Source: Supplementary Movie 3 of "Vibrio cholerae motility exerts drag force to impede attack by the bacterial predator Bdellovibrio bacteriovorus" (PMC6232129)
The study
The authors search for V. cholerae genes that change its susceptibility to B. bacteriovorus, a small bacterium that attaches to other Gram-negative bacteria, enters the periplasm and turns the prey into a round bdelloplast. They compare prey mutants by sequencing, competition, flow cytometry and microscopy.

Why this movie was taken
To watch live predator and prey together. V. cholerae infected with B. bacteriovorus is filmed by phase contrast with a ×90 objective; there are no fluorescent markers. V. cholerae cells are vibroid (curved rods); the predator is smaller, estimated at about 0.3 by 1 µm. The prey strain, the medium and the time after infection are not stated for this movie. Single panel, a zoomed-in portion of a larger field, shown at 0.25x speed, so many frames are repeats. A red arrow, present in the first frame, marks a predator-prey interaction of interest. No clock or scale bar is seen in the first and last frames.

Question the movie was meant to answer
How do the cells at the arrow behave and move over time, compared with other cells in the field?

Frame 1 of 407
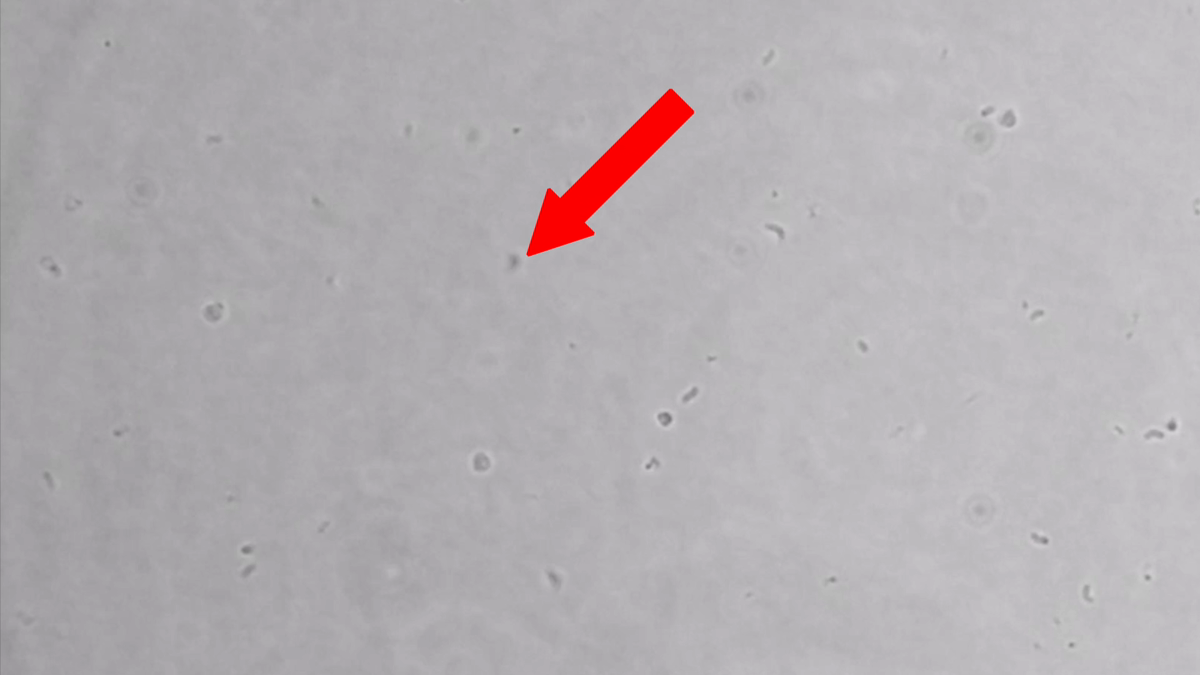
Two bacteria share this liquid: *Vibrio cholerae*, a curved rod driven by a single sheathed polar flagellum, and its much smaller predator, *Bdellovibrio bacteriovorus*, which also swims with one sheathed polar flagellum and is among the fastest bacteria for its size. From other work, the predator collides with prey, first attaches reversibly, then anchors by its non-flagellated pole, enters the periplasm and remodels the prey wall, so the rod rounds into a bdelloplast in which the predator grows on prey contents. Prey usually stop swimming early in this process, so motility at the arrow bears on how far an attack has gone.

The population already looks mixed. Some prey keep the curved-rod shape, tiny dark specks are the right size for free predators, and several rounded bodies, one beside a rod, are probably bdelloplasts, although phase contrast alone cannot exclude stressed, rounded vibrios or cells seen end-on. Some rods have a small dark body close by, which could be attachment or chance proximity.

The cell or pair at the arrow is a smudged dark body, blurred by fast movement or by lying out of focus, so predator and prey cannot be separated yet. Whether it swims, tumbles or merely jiggles by Brownian motion needs later frames.

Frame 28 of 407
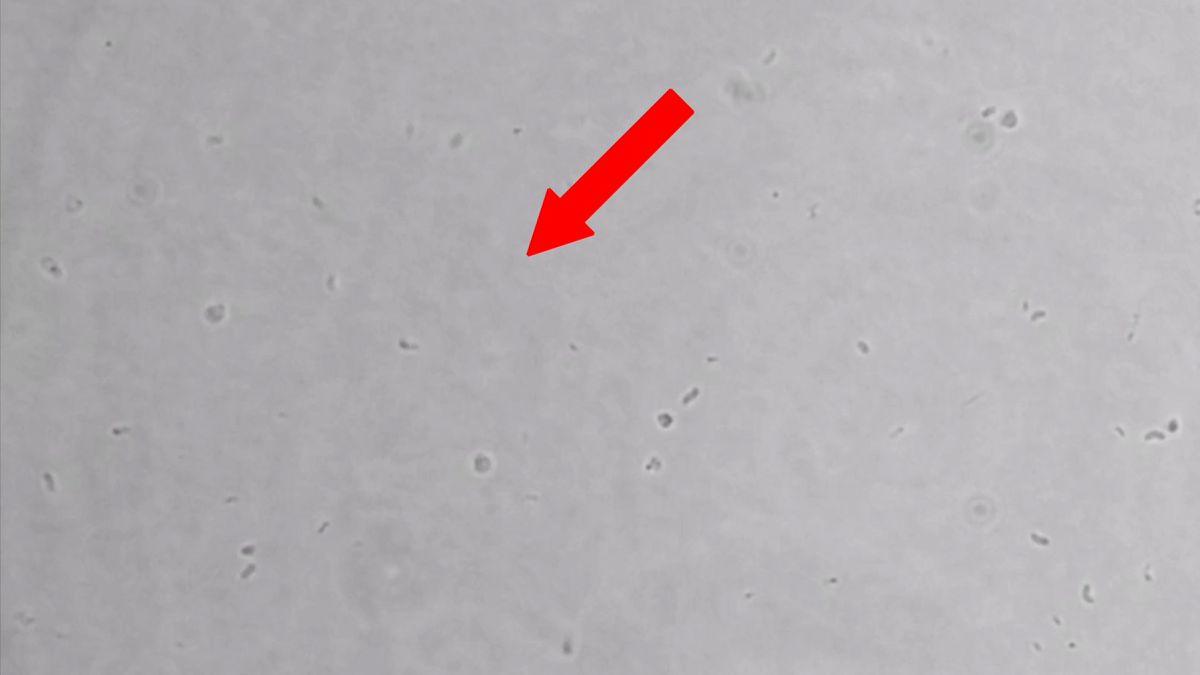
The arrowed cell is swimming. It leaves the arrow tip, bends into a clockwise arc and covers roughly ten cell lengths, far too directed for Brownian jiggle, so a flagellar motor is still driving it. As it enters the focal plane it sharpens into a short, bent body about the size of a vibrio, so being out of focus explains at least part of its earlier smudge. The curved path could come from swimming near the glass, where a rotating polar flagellum and counter-rotating body veer the cell, or from drag by an attached predator; no separate predator is resolved on it yet. If it does carry one, the attack has not stopped swimming.

At least two other cells also travel in different directions, one a curved rod that leaves focus, which argues against bulk flow. The rounded bodies and several rods stay in place, as expected for bdelloplasts or immobilised prey, although surface attachment or a lack of motor activity would look the same.

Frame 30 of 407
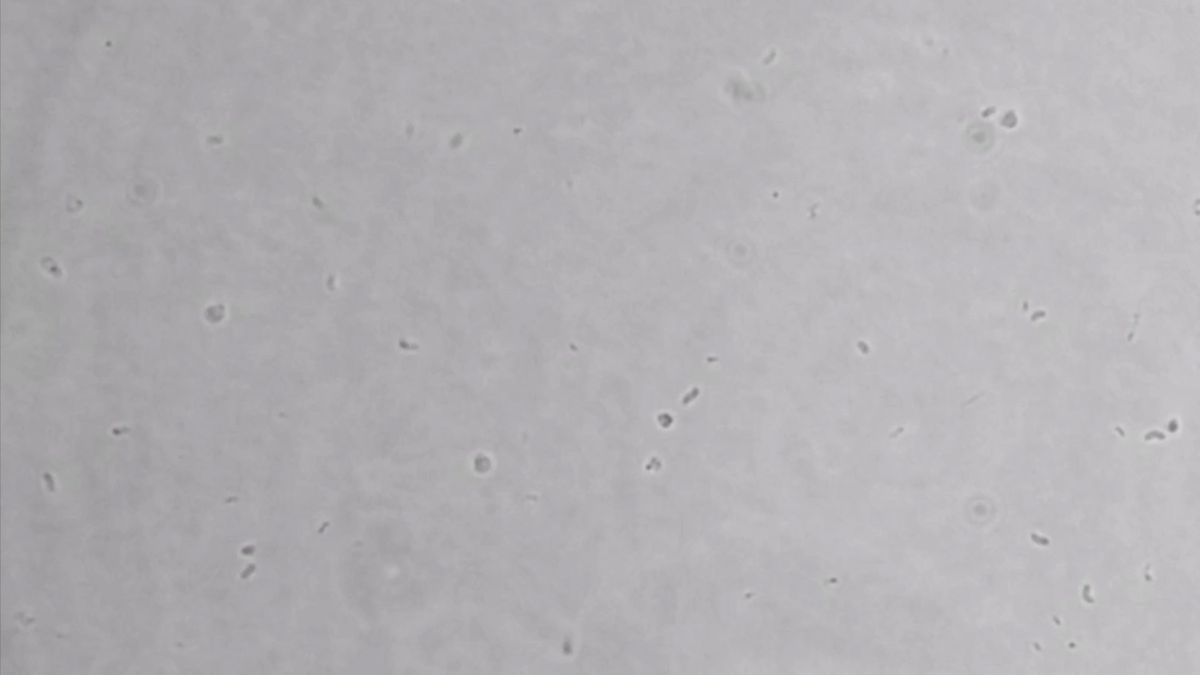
Neither predator nor prey visibly changes state over these two frames. The rods, the rounded probable bdelloplasts and the predator-sized specks all keep their positions and outlines. Even the cells that were swimming earlier show no displacement. Because the slowed movie repeats frames, this is probably nearly the same captured instant, so it should not be read as flagellar motors stopping or prey being paralysed by attack.

The arrow has been removed, and no cell sits where its tip pointed, consistent with the marked cell having already swum away. A faint small body now shows where the arrow's shaft had been. It was probably hidden rather than newly arrived, and it is too faint to call a free predator, an out-of-focus vibrio or debris. The rod beside the dark rounded body stays separated from it by a narrow gap, so this interval adds no evidence of attachment or entry.

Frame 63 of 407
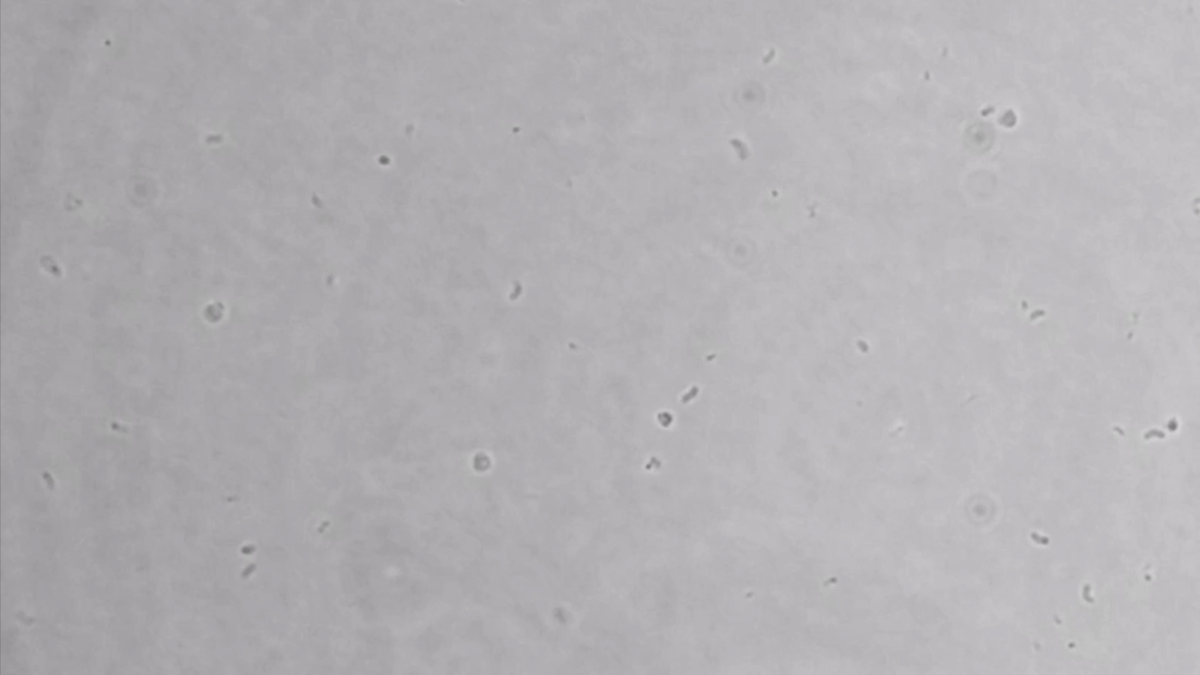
At least three vibrios keep swimming, so their motors and energy supply still work. The short bent cell, most likely the arrowed one, continues its clockwise arc through well over half a circle, covering about twelve cell lengths. Such sustained turning fits swimming close to glass better than random reorientation, though an unseen passenger could still bias it; no separate predator is resolved, and no rounding is visible.

A second cell takes a nearly straight, shorter path and sharpens into a compact dark body, probably tilted toward the optical axis. A third, out of focus at first, moves away, then doubles back and enters focus as a clear curved rod. This could be a tight loop or a motor reversal, which *V. cholerae* is known to use to change direction.

Meanwhile the rounded probable bdelloplasts and most rods stay put without changing shape. One oval cell holding a dark spot might contain a predator, but condensed prey contents would look similar. One rod pivots slightly in place, as expected from a loose tether or Brownian motion.

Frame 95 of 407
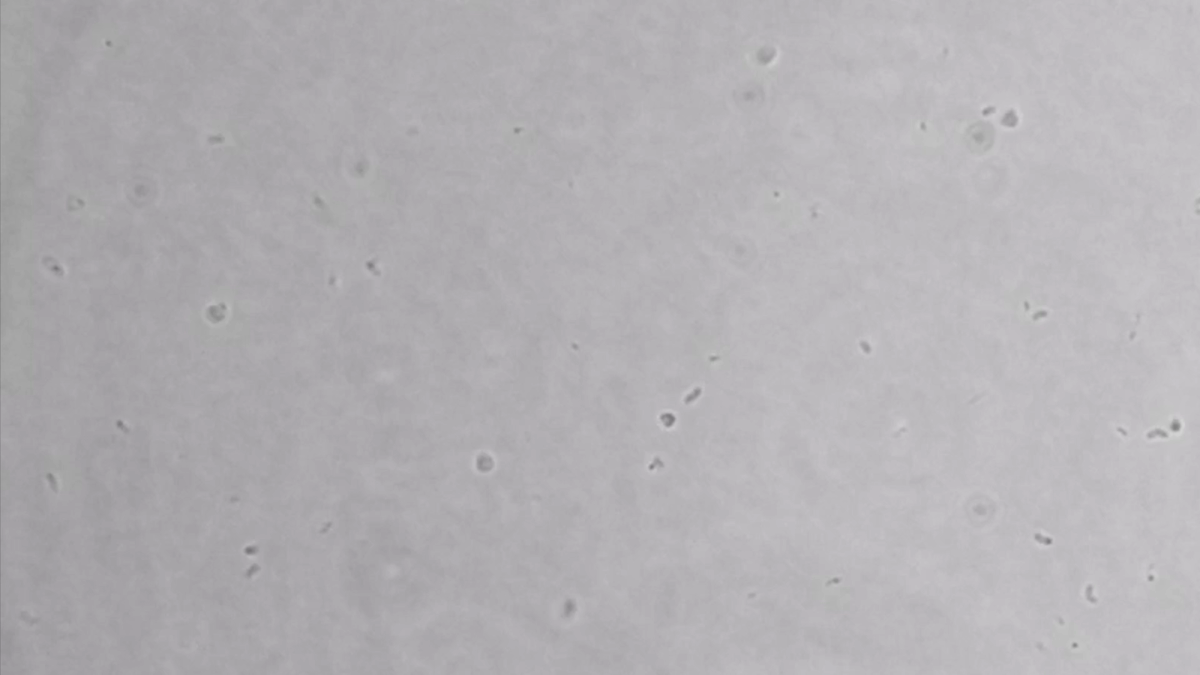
Flagellar motors stay active, and the swimmers now differ in how they steer. The arrowed cell can be followed without a gap since the start. It keeps turning clockwise for another ten cell lengths and has now lapped a loop about six lengths across nearly one and a half times. No predator is resolved on it and it has not rounded, so any attack has not stopped its motor. Uninfected vibrios in the paper's comparison movie also loop clockwise, and forward-swimming *V. cholerae* are known to curve to the right along a chamber floor (PMC8478464), so this fits hydrodynamic circling near the glass and is no sign of attack.

The curved rod that doubled back earlier runs tip-first up to a still, predator-sized speck, then backs away along its course. This second near-reversal favours motor switching over a tight loop. The speck stays behind, so even if the two touched, no attachment followed. The rod ends blurred over the place of a still rod; contact and passage above it cannot be told apart yet. The compact swimmer nearly stops sideways while fading from focus, so it has probably moved along the optical axis.

Another predator-sized speck travels two to three vibrio lengths, about a quarter of the arrowed cell's speed. Free *Bdellovibrio* can reach 160 µm/s (PMC10225642), so its identity stays open. The rounded probable bdelloplasts and most rods remain in place, with no visible entry or rounding.

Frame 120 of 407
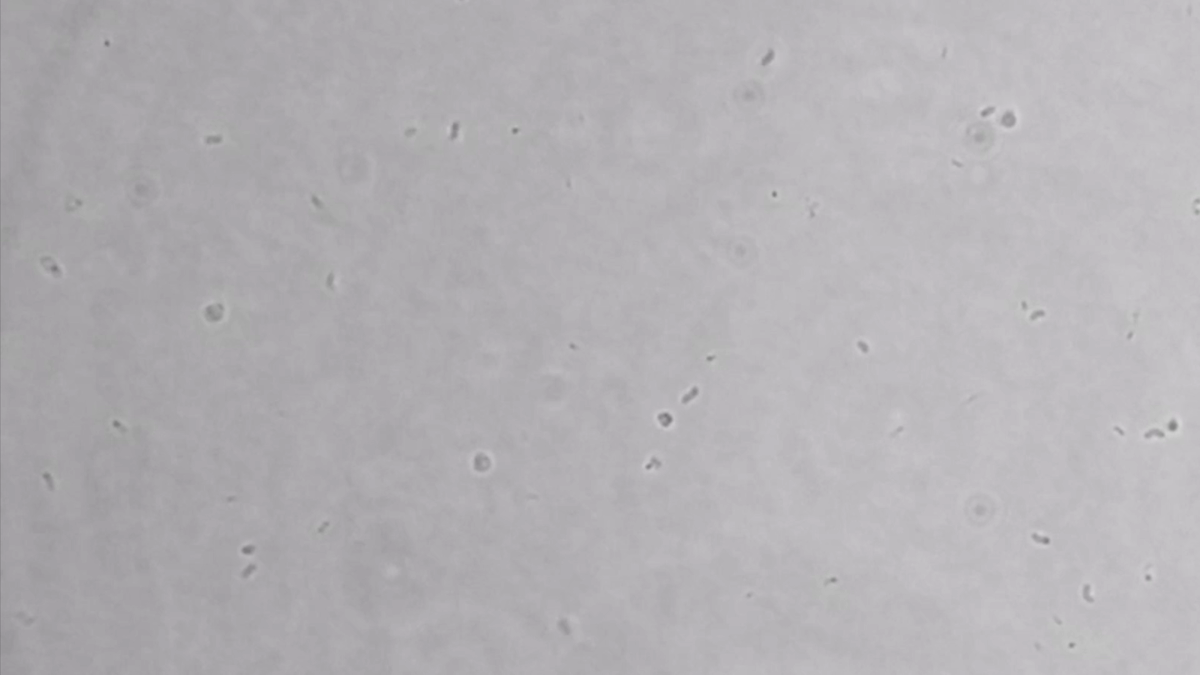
The arrowed cell is still under flagellar power, but its loop opens out. It turns clockwise by only about 70 degrees over some eight cell lengths, against a half-turn over ten lengths before, without slowing. Keeping the same handedness at a wider radius fits hydrodynamic circling by a cell whose distance from the glass, or angle to it, has changed. It now looks longer, with two dark ends; these could be constricting halves of a dividing vibrio, a cell with a predator at one pole, or simply its curvature seen side-on. Short uninfected vibrios in the paper's comparison movie also look two-lobed at moments, which favours the last. If a predator is attached, the motor has survived it.

The reversing swimmer briefly separates from the still rod it overlapped and closes on it again, until a single, darker, unrounded rod is visible. The two are probably superimposed at different depths, so no stable attachment is shown.

The slow predator-sized speck moves another two to three vibrio lengths, curving anticlockwise toward the side of the small rod and rounded body nearby, though still two to three lengths from them. If it is *Bdellovibrio*, this is not yet an attack. Most stationary rods and probable bdelloplasts show no clear change.

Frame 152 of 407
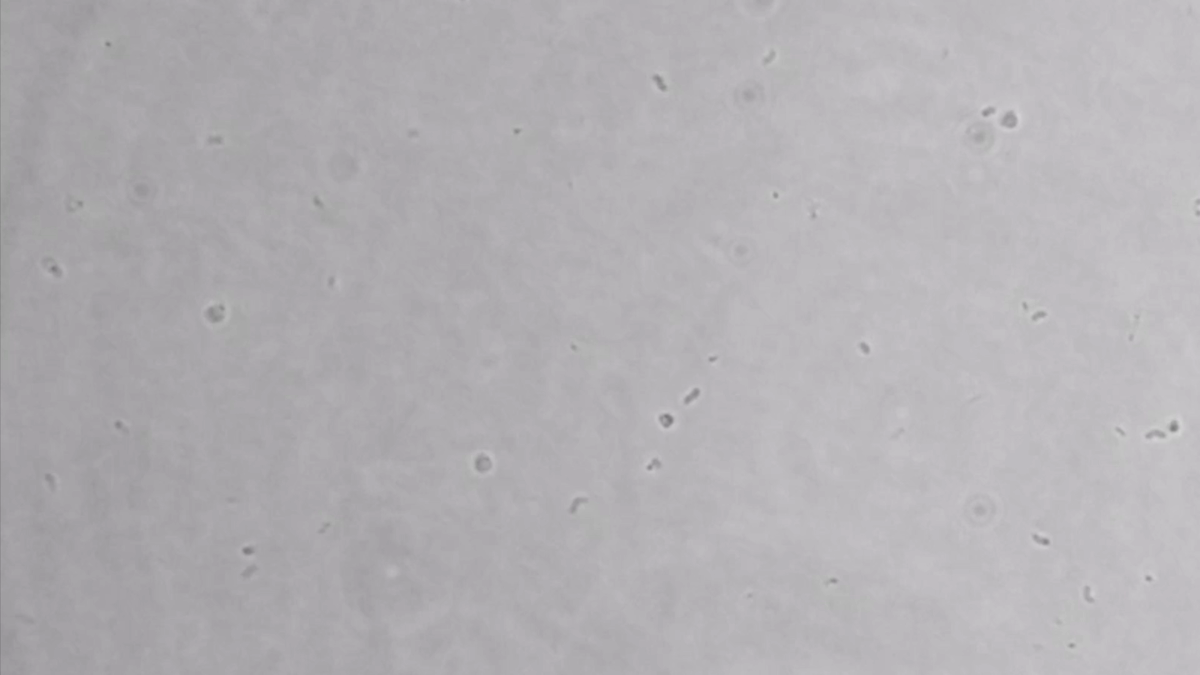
Two swimmers now steer the same way, which strengthens the case that the glass surface, rather than a passenger, bends their paths. The arrowed cell arcs clockwise, gently, for about eleven more cell lengths without slowing. Its body still looks two-part, leaving division, curvature or a pole-attached predator open, and it has not rounded.

A second curved vibrio swims into the focal plane near the dark rounded body and its neighbouring rod, then also veers clockwise past them without stopping. No predator is visible on it, so clockwise circling cannot be taken as a sign of attack.

The reversing swimmer shifts briefly around the still rod again, then is gone, leaving that rod alone and unrounded, so the repeated overlaps were probably passages at another depth. The slow predator-sized speck does not stop either: it loses focus but glides on past the small rod and ends between one and two vibrio lengths from the rounded body beside it. If it is *Bdellovibrio*, it has come near possible prey without attaching. The probable bdelloplasts keep their shape and place, and no entry or rounding is visible.

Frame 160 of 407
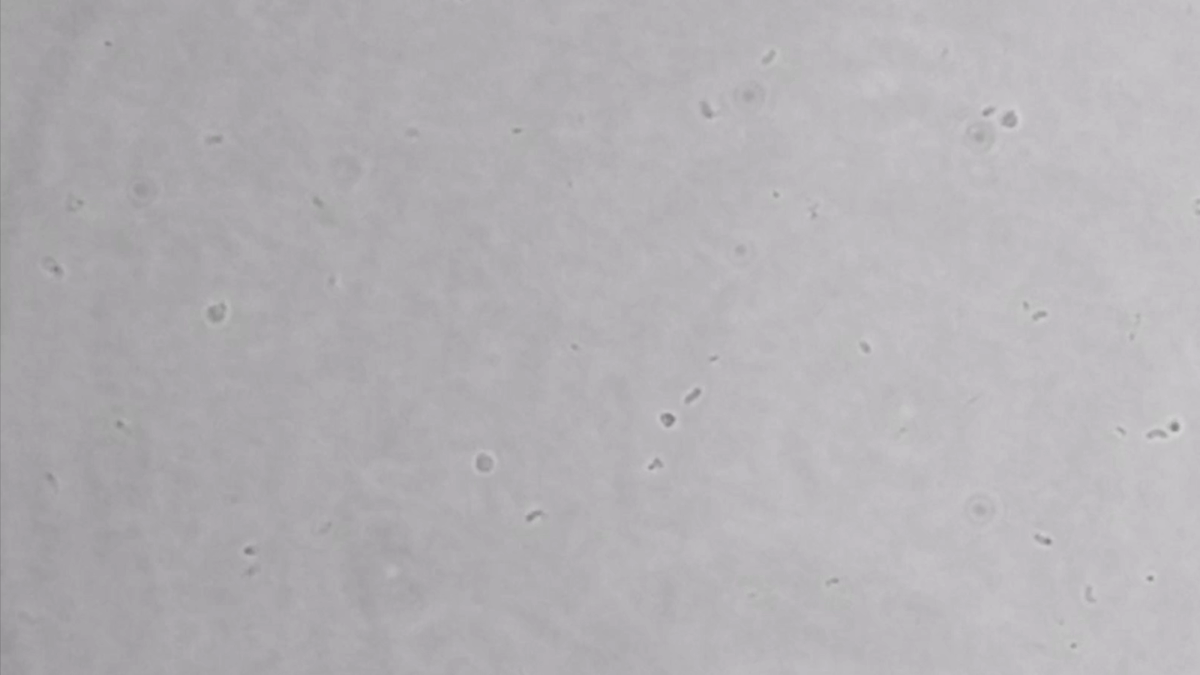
Two vibrios remain under steady flagellar power, and neither shows a stalled motor or rounding. The arrowed cell goes between two and three cell lengths in two nearly equal steps. It bends slightly clockwise, at about the gentle rate it has kept since its loop opened out, so steering has not visibly changed. Its body also lies at an angle to its path and still looks two-part, so an attached predator remains possible but unresolved.

The second vibrio moves two to three lengths away from the dark rounded body. Its outline alternates between hooked and straighter, as expected if its curved body counter-rotates against the flagellum.

Many still cells sharpen and several predator-sized specks appear together, then fade. This is a brief focus shift exposing bodies at another depth, not predators arriving. One lies near the second swimmer's path, but no contact is visible. The slow, defocused speck creeps on past the far rounded body. The probable bdelloplasts keep their shape and place.

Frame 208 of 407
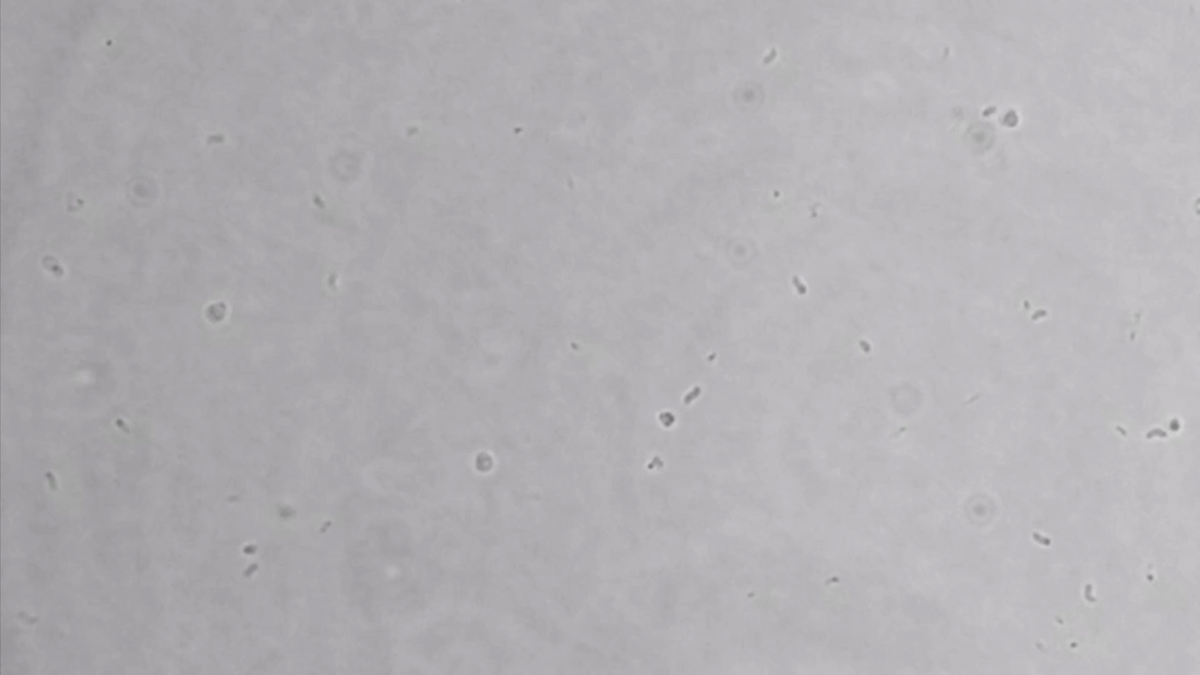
The arrowed cell slows sharply beside a small branched cluster of predator-sized bodies, then picks up again. It arrives at about one and a quarter cell lengths per captured step, drops to a third of a length for three steps while its body swings widely at the cluster's edge, then recovers to nearly one length. The cluster neither moves nor leaves with it, so no capture or attachment is seen. It may have brushed or snagged there. However, *V. cholerae* is known to slow briefly in open liquid (PMC8478464), and uninfected vibrios in the comparison movie also slow and recover, so slowing alone does not mean attack. Over about eleven lengths it keeps bending clockwise, and its compact, hooked and waisted outlines follow one another as in a rolling, tilting cell; division or a pole-attached predator remains possible.

The second vibrio runs nearly straight for about twelve lengths, past a pale rounded body and a still rod without stopping, and blurs as it goes. Losing curvature while leaving focus fits a cell moving away from the glass, supporting surface-driven circling.

The slow predator-sized speck turns back anticlockwise and crosses the far rounded body and its rod at another depth, emerging on the other side without stopping. If it is *Bdellovibrio*, this is an encounter without an attack. The oval cell with the dark spot and the probable bdelloplasts remain unchanged.

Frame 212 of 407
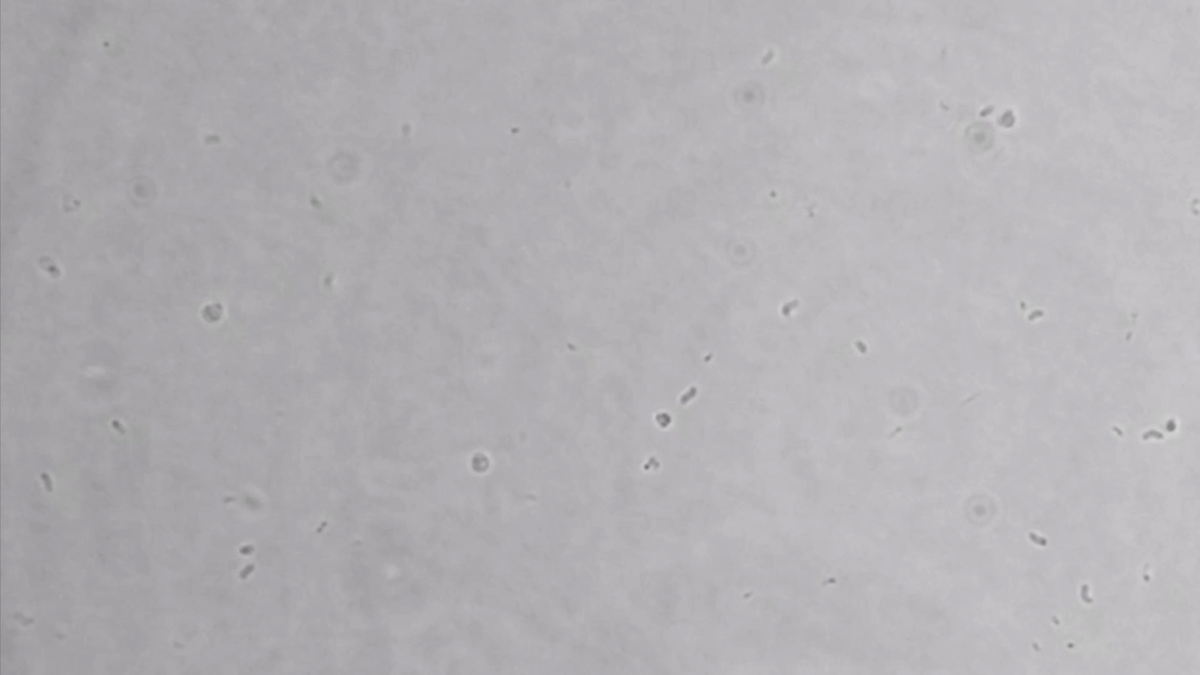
The short bent cell, most likely the arrowed one, is still driven by its flagellum and keeps turning clockwise. In what is effectively one captured step, it advances a little over one cell length while its body swings through most of a right angle, far more than its path bends. A curved rod that rolls against its own flagellum would swing this way, so this supports rolling and tilting. The cell now looks hooked, with its darker, bulkier end leading. This could be the near end tilted through focus or a predator at the pole, but no separate outline is resolved and the motor has not stalled.

A defocused body near the small cells at the other side of the field moves about two cell lengths and lengthens, consistent with a swimmer at another depth. The pale-centred defocused body shifts only slightly. The still rods, probable bdelloplasts and oval cell with the dark spot share only a slight common drift, so no attachment, entry or rounding is seen.

